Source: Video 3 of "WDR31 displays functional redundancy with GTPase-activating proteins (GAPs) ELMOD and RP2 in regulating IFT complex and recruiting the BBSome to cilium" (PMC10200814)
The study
The authors ask what WDR-31, ELMD-1 and RPI-2 do in cilia of C. elegans sensory neurons. They use single, double and triple mutants and film tagged components of intraflagellar transport (IFT), the two-way traffic along cilia.

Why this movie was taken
It is one of a set, each following a different IFT protein. Here it is GFP::CHE-3, the heavy chain of the cytoplasmic dynein motor (human DYNC2H1), tagged at its own gene (single copy). Bright signal is GFP, shown in grey. After a title card, 12 labelled panels appear. Top row: wild type, wdr-31(tm10423), rpi-2, elmd-1, rpi-2;elmd-1, wdr-31;elmd-1. Bottom row: wdr-31;elmd-1 again, wdr-31;rpi-2, then two panels each of wdr-31(syb1568);rpi-2;elmd-1 and wdr-31(tm10423);rpi-2;elmd-1. Brackets mark the cilia base; arrowheads and asterisks are not explained in the frames. The cilia are probably the tail (phasmid, PHA/PHB) cilia, as in the matching figure. Live epifluorescence, 3 frames per s, up to 120 frames; playback speed not stated, no clock. Scale bars 3 µm.

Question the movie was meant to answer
Are the distribution and movement of GFP::CHE-3 along the cilia the same or different across these genotypes?

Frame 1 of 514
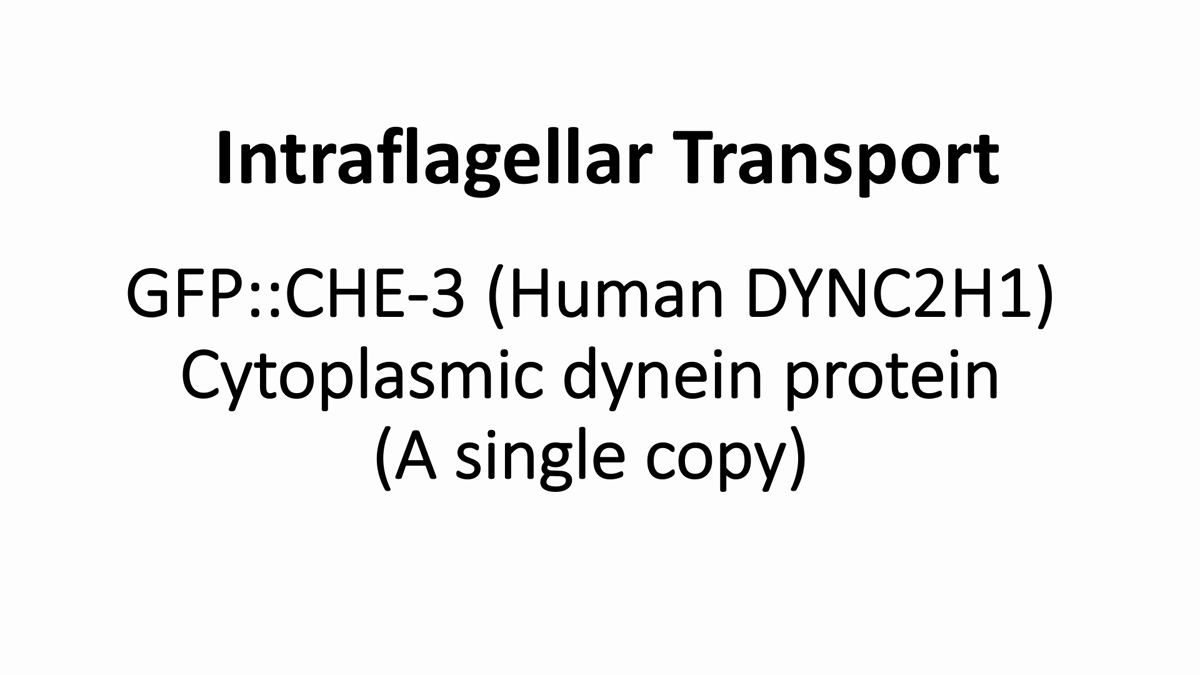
Each sensory neuron of the worm ends its dendrite in a cilium, a microtubule rod that cannot make its own protein and so depends on IFT for building and upkeep. In *C. elegans*, earlier work shows kinesin-II and OSM-3 hauling IFT trains from the base to the tip, carrying dynein-2 as inactive cargo. At the tip the trains are remodelled, dynein-2 switches on, and it walks the components back. CHE-3 is the heavy chain of that return motor, so GFP::CHE-3 should report dynein both as passenger going out and as engine coming back. Because the tag sits on the native gene, its brightness should approximate normal motor levels rather than overexpression.

The mutants test whether WDR-31, ELMD-1 and RPI-2 help this cycle. RP2 and ELMOD proteins are known elsewhere as GTPase-activating proteins for ARL/ARF-family GTPases; WDR-31 is a WD40-repeat protein. If they act redundantly, single mutants might look normal while combined losses disturb dynein entry, turnaround or return. A failed return would probably leave dynein piled up within the cilium; failed entry would leave it at the base.

The frame is only a title card naming the motor, so no cilium is visible and its state cannot yet be judged.

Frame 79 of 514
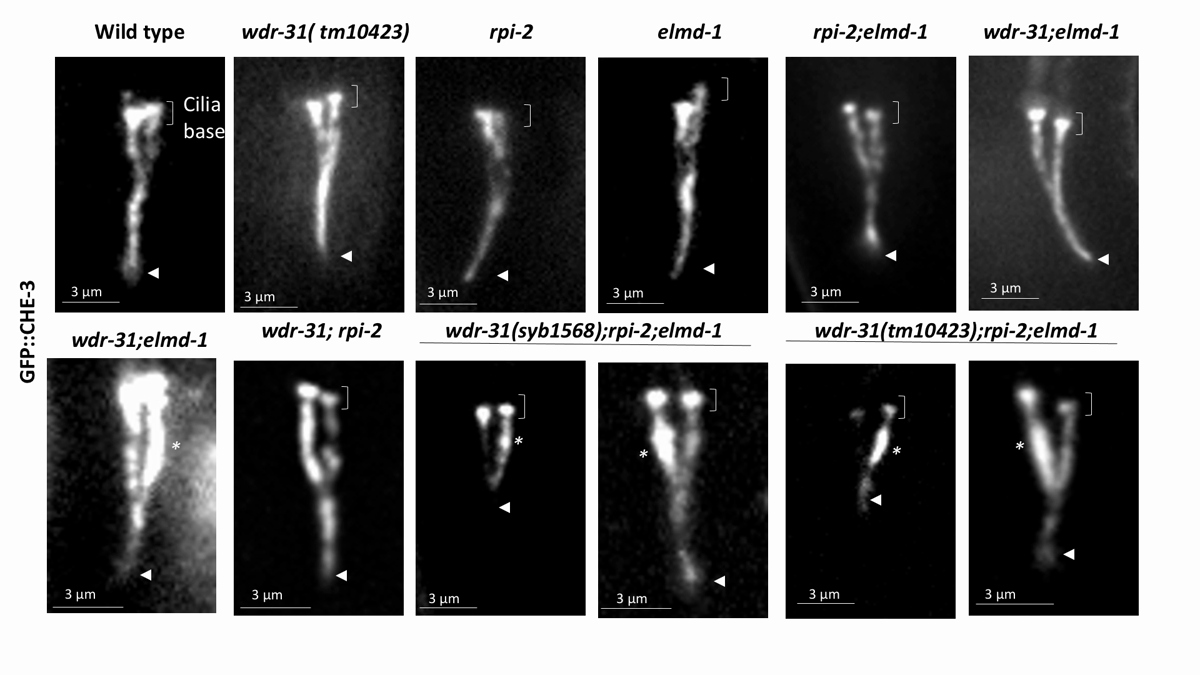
The neurons carry dynein-2 into their cilia in every genotype, so losing these proteins does not abolish entry. In wild type, CHE-3 is concentrated at the two ciliary bases, where IFT trains assemble, and extends along both cilia to the tips, which lie together distally. The single mutants and rpi-2;elmd-1 broadly keep this pattern. So does wdr-31;rpi-2, except that one of its cilia is much richer in CHE-3 than its partner from the base to where they converge.

The triple mutants instead hold dense CHE-3 within the proximal-to-middle shaft, often in only one cilium of the pair, with much weaker signal beyond. One wdr-31;elmd-1 example resembles this while the other looks normal, suggesting variable penetrance. All these pools are at or near display saturation, so their true contents and inner structure cannot be judged. Dynein probably stalls there, either returning or as outbound cargo; a local swelling could also hold more. One example of each triple has signal for only about 5 µm, versus 8–9 µm in wild type, so the cilium may be short or its distal part dynein-poor. A single time point cannot show train movement.

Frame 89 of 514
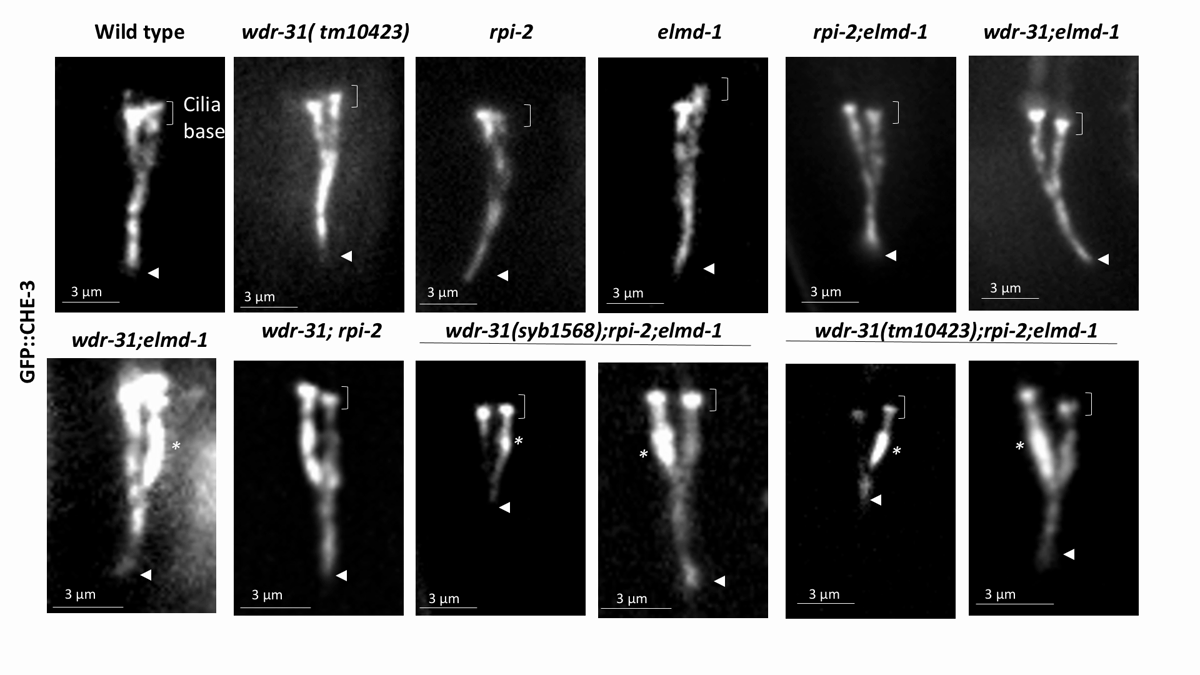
Dynein-2 is riding outward along the ciliary shafts, while the pools at the bases hold their places. In wdr-31;rpi-2, a CHE-3 bead on the weaker cilium shifts about 0.8 µm tipward, toward where the pair converges, in equal small steps, as expected of an IFT train carrying dynein as cargo. In the other wild-type, single- and double-mutant cilia, CHE-3 beads break up, merge and reappear at new spacings. The change is clear in the top-row wdr-31;elmd-1 cilia, where a smooth shaft becomes beaded. Only a few recorded images span this interval, so most of these beads cannot yet be assigned a direction.

In the triple mutants, the dense shaft CHE-3 stays in the same part of the cilium, so it behaves as a persistent pool rather than a passing train, although saturation hides exchange within it. Beyond the pool in the short syb1568 triple, CHE-3 moves outward by well over half a micrometre toward the distal end. Dynein therefore still travels past the point of convergence there, so the block is likely partial.

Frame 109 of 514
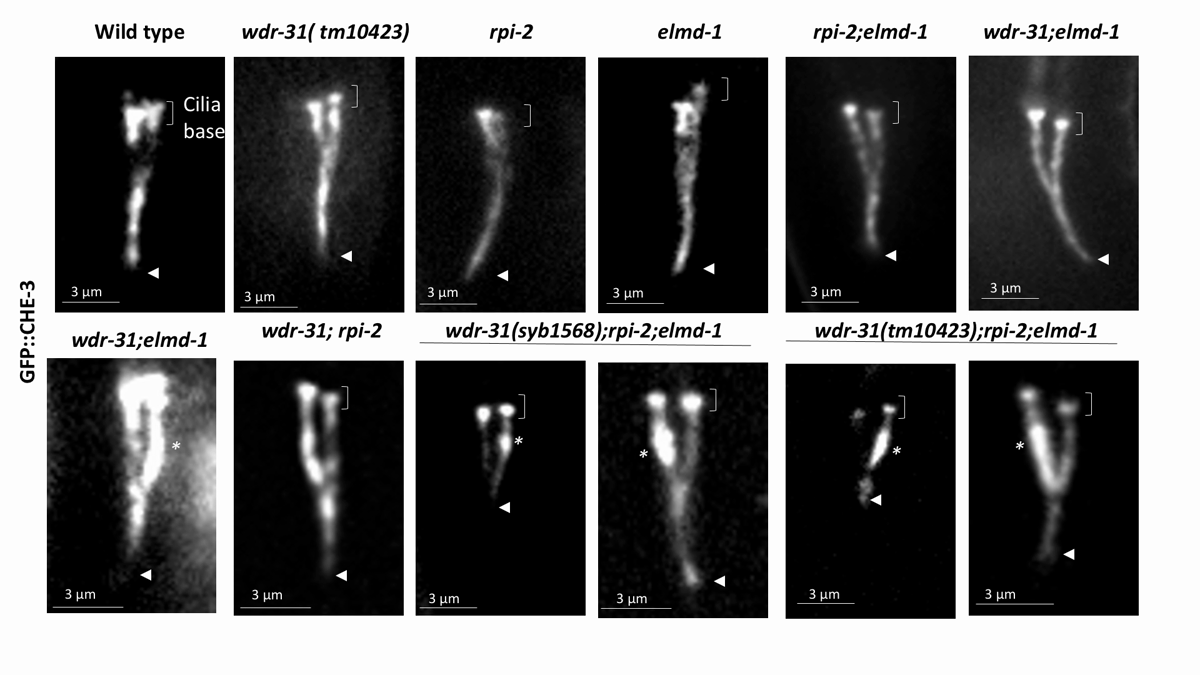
Dynein-2 keeps moving along the shafts of the wild-type, single-mutant and most double-mutant cilia. The clearest case is wdr-31;rpi-2, where the outbound CHE-3 bead leaves the weaker cilium, enters the stretch where the two cilia run together and becomes a dense patch there, still advancing tipward. The patch was therefore delivered by outward transport rather than by returning trains. Its brighter partner thins proximally, but keeps a dense segment just before the pair converges. In rpi-2;elmd-1, the bright tip pool shrinks while CHE-3 brightens about 1.5 µm behind it, as expected if dynein leaves after turnaround, though incoming trains or a focus change could contribute. The beads in the top-row wdr-31;elmd-1 cilia have smoothed out again, so that beading was transient.

The marked pools in the triple mutants and the bottom-row wdr-31;elmd-1 example neither clear nor travel. That strengthens the case for local retention, while changing signal beyond the pools still argues against a complete block. Which step holds dynein there remains unresolved.

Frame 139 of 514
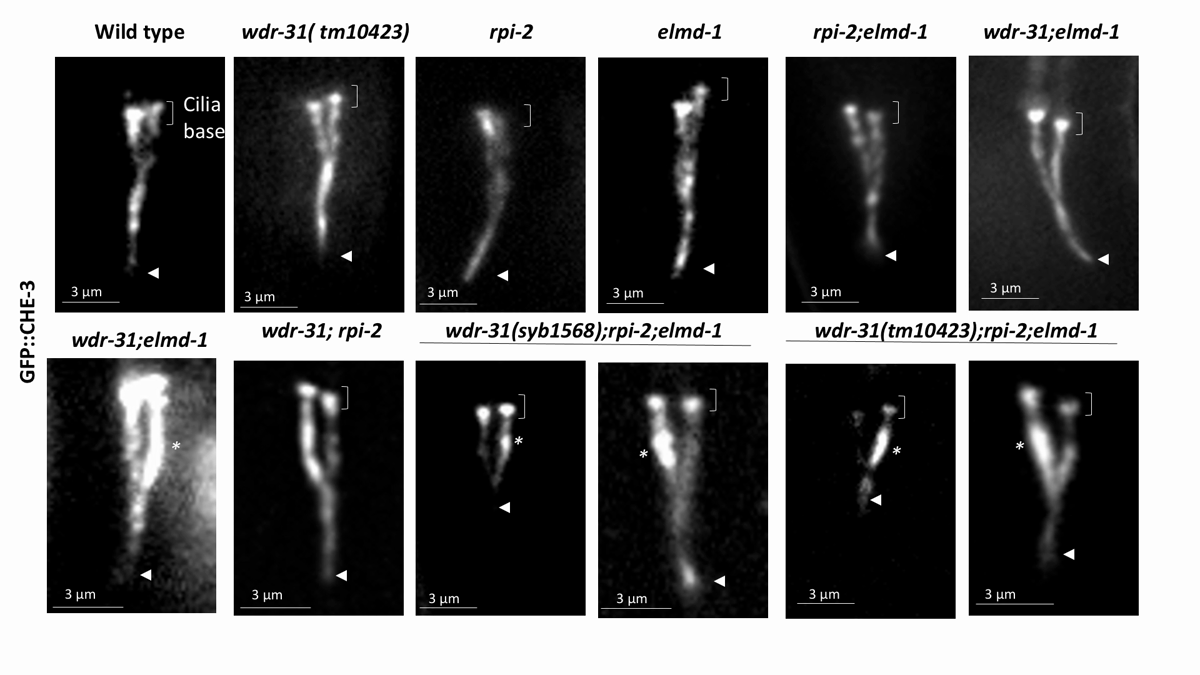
Dynein-2 is delivered to the ciliary tip both in the wdr-31;rpi-2 double mutant and in a triple mutant. In wdr-31;rpi-2, the dense CHE-3 patch in the shared stretch runs outward almost to the tip and disperses, leaving a smooth, dimmer distal shaft. It was therefore a passing outbound cluster of trains. The brighter cilium of that pair nevertheless keeps two standing CHE-3-rich stretches, one just before convergence, so part of its dynein may also be held back, more mildly than in the triples. Wild-type and elmd-1 shafts also keep rearranging, with a brief gap opening and refilling in elmd-1.

In all the triples, the marked pools hold their positions. Yet in the longer syb1568 pair, a CHE-3 patch emerges where the cilia converge, moves outward by about 4 µm and condenses into a compact spot at the tip. Outbound dynein therefore still reaches the tip in a triple mutant. Because the cilia overlap there, the train may have come along the unmarked partner, so it does not prove passage through the pool.

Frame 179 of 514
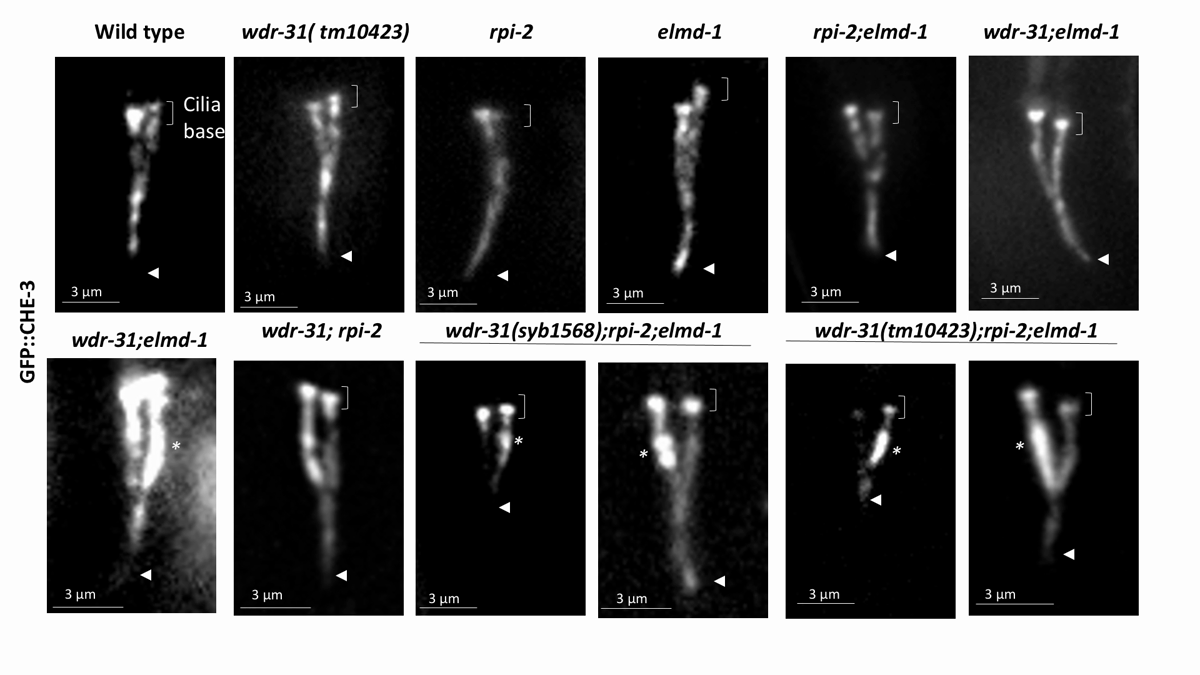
Rpi-2 launches a large outbound load of dynein-2. The bright CHE-3 stretch just beyond its base moves off tipward, advancing roughly 2 µm along the shaft by the end of the interval and leaving less signal behind it. The proximal buildup was therefore a cluster of trains waiting to leave or just departing, unlike the triple-mutant pools. Wild-type and wdr-31 shafts keep re-beading.

Dynein-2 in the triple mutants stays at the marked sites. In the longer syb1568 example, the dense CHE-3 mass begins to show two adjoining lobes, neither of which travels. Since the pool was saturated before and is fading, the lobes were probably there all along and are only now becoming visible, so they do not show rearrangement.

In the same pair, the tip concentration noted earlier persists for most of the interval, then dims. Some dynein has probably turned around and left, which weakens the case for permanent retention at the tip, though focus or bleaching could contribute.

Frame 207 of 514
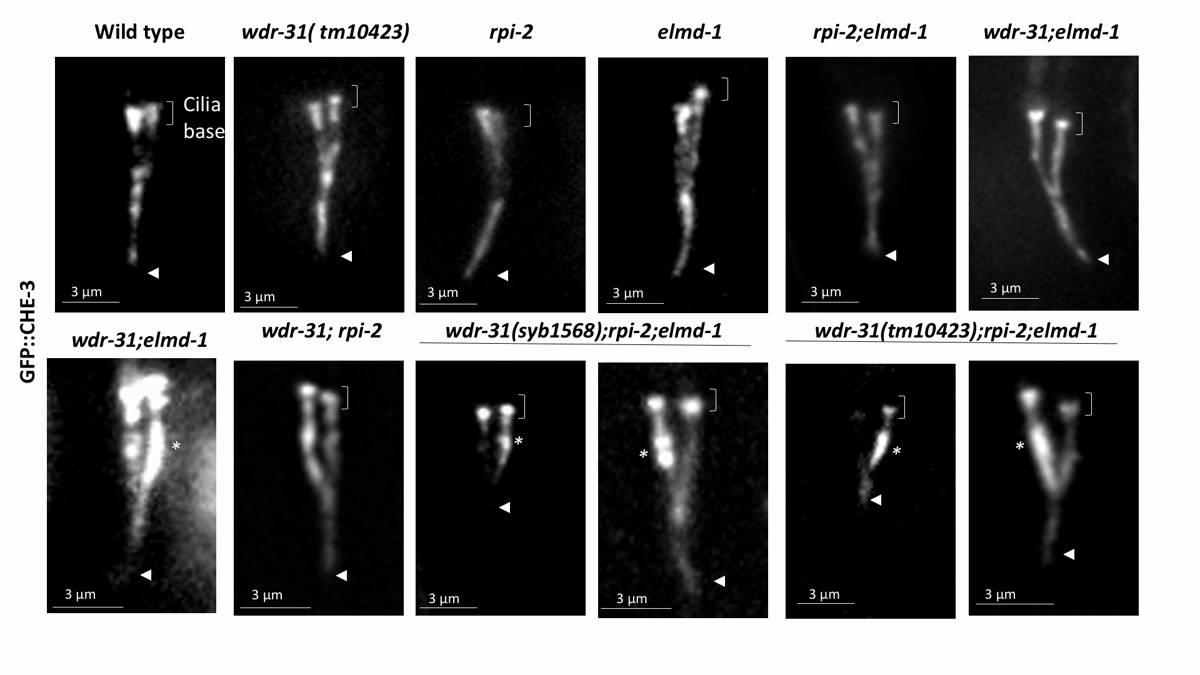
Dynein-2 continues its outbound run in rpi-2. A CHE-3-poor stretch opens in mid-shaft as the rear of the departing cluster shifts steadily tipward by about 2 µm while the base stays bright. Few trains follow close behind, so losing RPI-2 alone leaves outbound transport working but unevenly supplied at this moment. In elmd-1, the tip pool fades while a bead brightens farther back along the shaft. That bead then moves tipward, so it is a new outbound train rather than dynein returning from the tip.

The triple-mutant pools persist, and the two lobes in the longer syb1568 example stay near saturation, so their apparent blurring says little. In that pair, CHE-3 leaves the unmarked base, moves along that cilium and through the point of convergence, and forms a patch in the shared mid-shaft as the tip dims. The unmarked partner can therefore supply the distal signal without any dynein passing the pool. In the bottom-row wdr-31;elmd-1 example, the unmarked cilium breaks into beads while the marked pool remains, placing retention in one cilium of the pair.

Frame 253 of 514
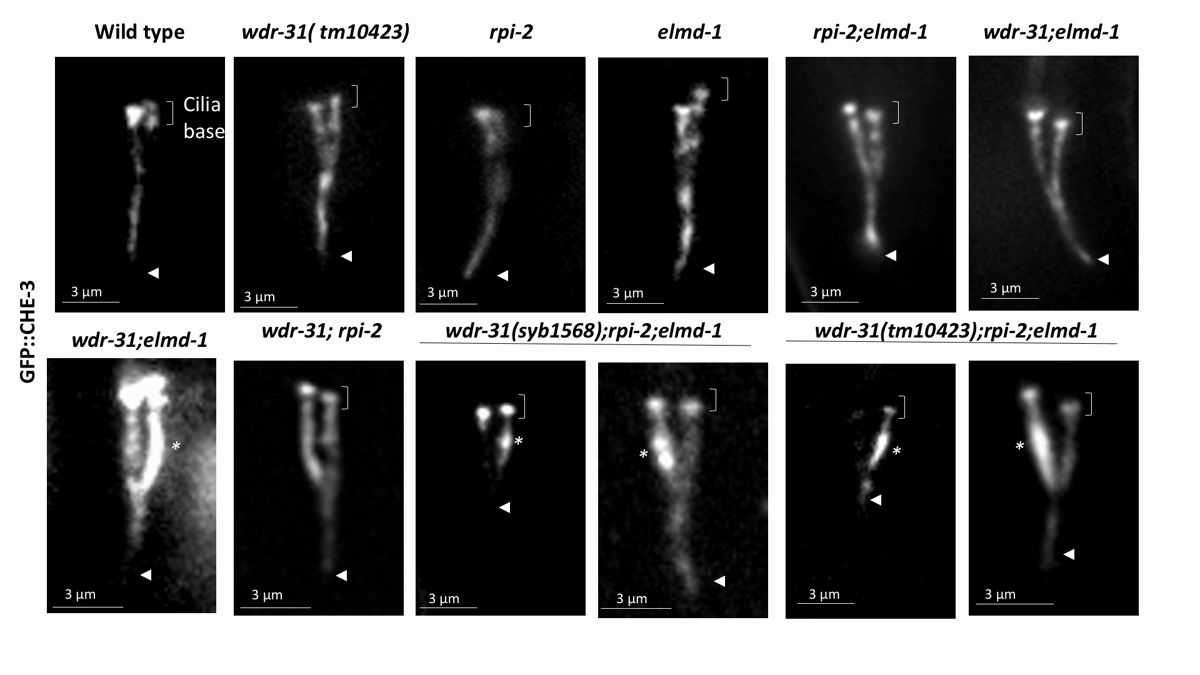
Dynein-2 is delivered to the ciliary tip in rpi-2;elmd-1, so losing both proteins does not stop arrival there. An outbound CHE-3 train leaves a gap behind it, merges with the tip signal and builds a dense tip spot; the spot then stretches back along the distal shaft and dims, as expected if dynein leaves after turnaround. The final jump to a sharper, brighter cilium returns this panel to its opening image, so it is a clip restart rather than a burst of delivery.

In rpi-2, the rear of the outbound cluster runs on to the distal end and the mid-shaft gap refills from the base, so trains are leaving again.

The triple-mutant pools remain in place, and in the longer syb1568 example the two lobes become distinct as the pool fades. Beyond it, the mid-shaft patch extends outward and the tip brightens for a time, again showing arrival at the tip, possibly by way of the unmarked partner. The short syb1568 cilium keeps little CHE-3 beyond its pool, so retention varies between cilia of the same genotype.

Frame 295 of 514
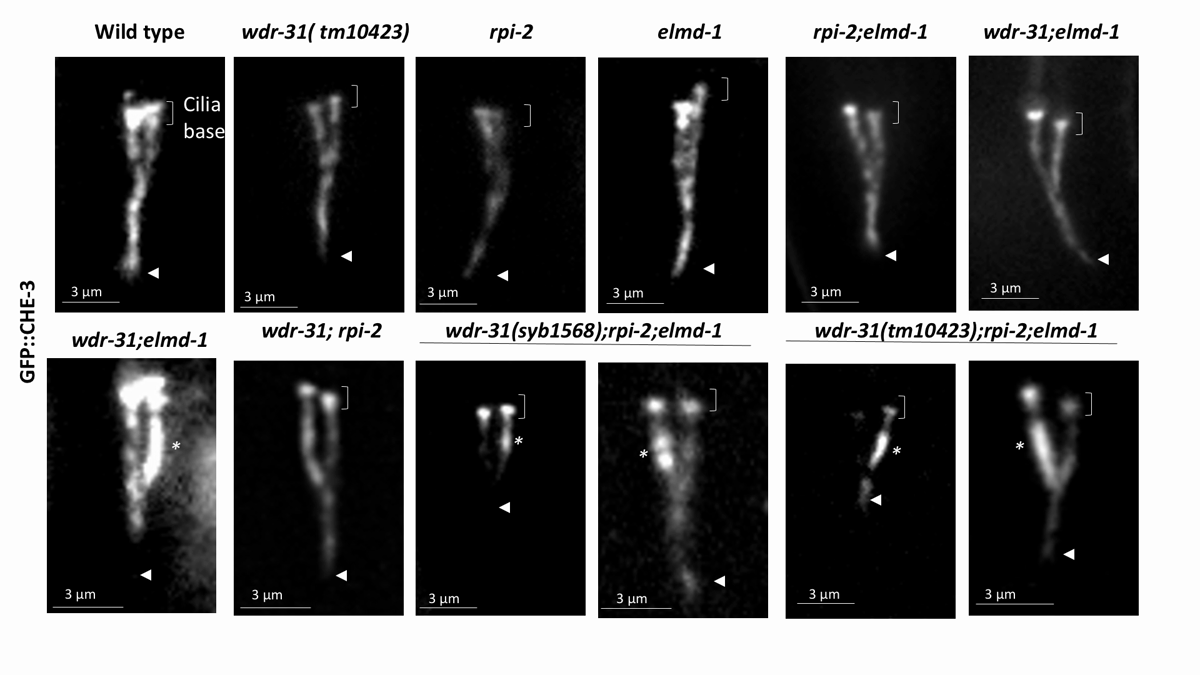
Dynein-2 keeps moving through the wild-type cilia even as their signal fades. The shaft CHE-3 breaks into beads, a compact spot forms at the tip with a depleted stretch behind it, and the spot then spreads and dims, as expected if trains arrive, turn around and leave. The final jump to a brighter, fuller cilium repeats the opening image, so it is a clip restart, and much of the earlier wild-type dimming was bleaching. The elmd-1 clip also restarts during the interval. In rpi-2;elmd-1, the dense tip spot disperses, but this clip has already restarted and repeats its first frames, so it is not a second instance.

The triple-mutant pools still do not travel. The longer syb1568 tip brightens and fades, as expected if trains keep arriving by one or both cilia. The short syb1568 pool becomes weaker and more drawn out while both bases stay bright, so some retained dynein may be exchangeable, although bleaching or focus could contribute. In the bottom-row wdr-31;elmd-1 pair, a CHE-3 bead forms transiently beyond the pool; it probably came along the unmarked cilium, where a bead had been advancing, so it need not have passed the pool.

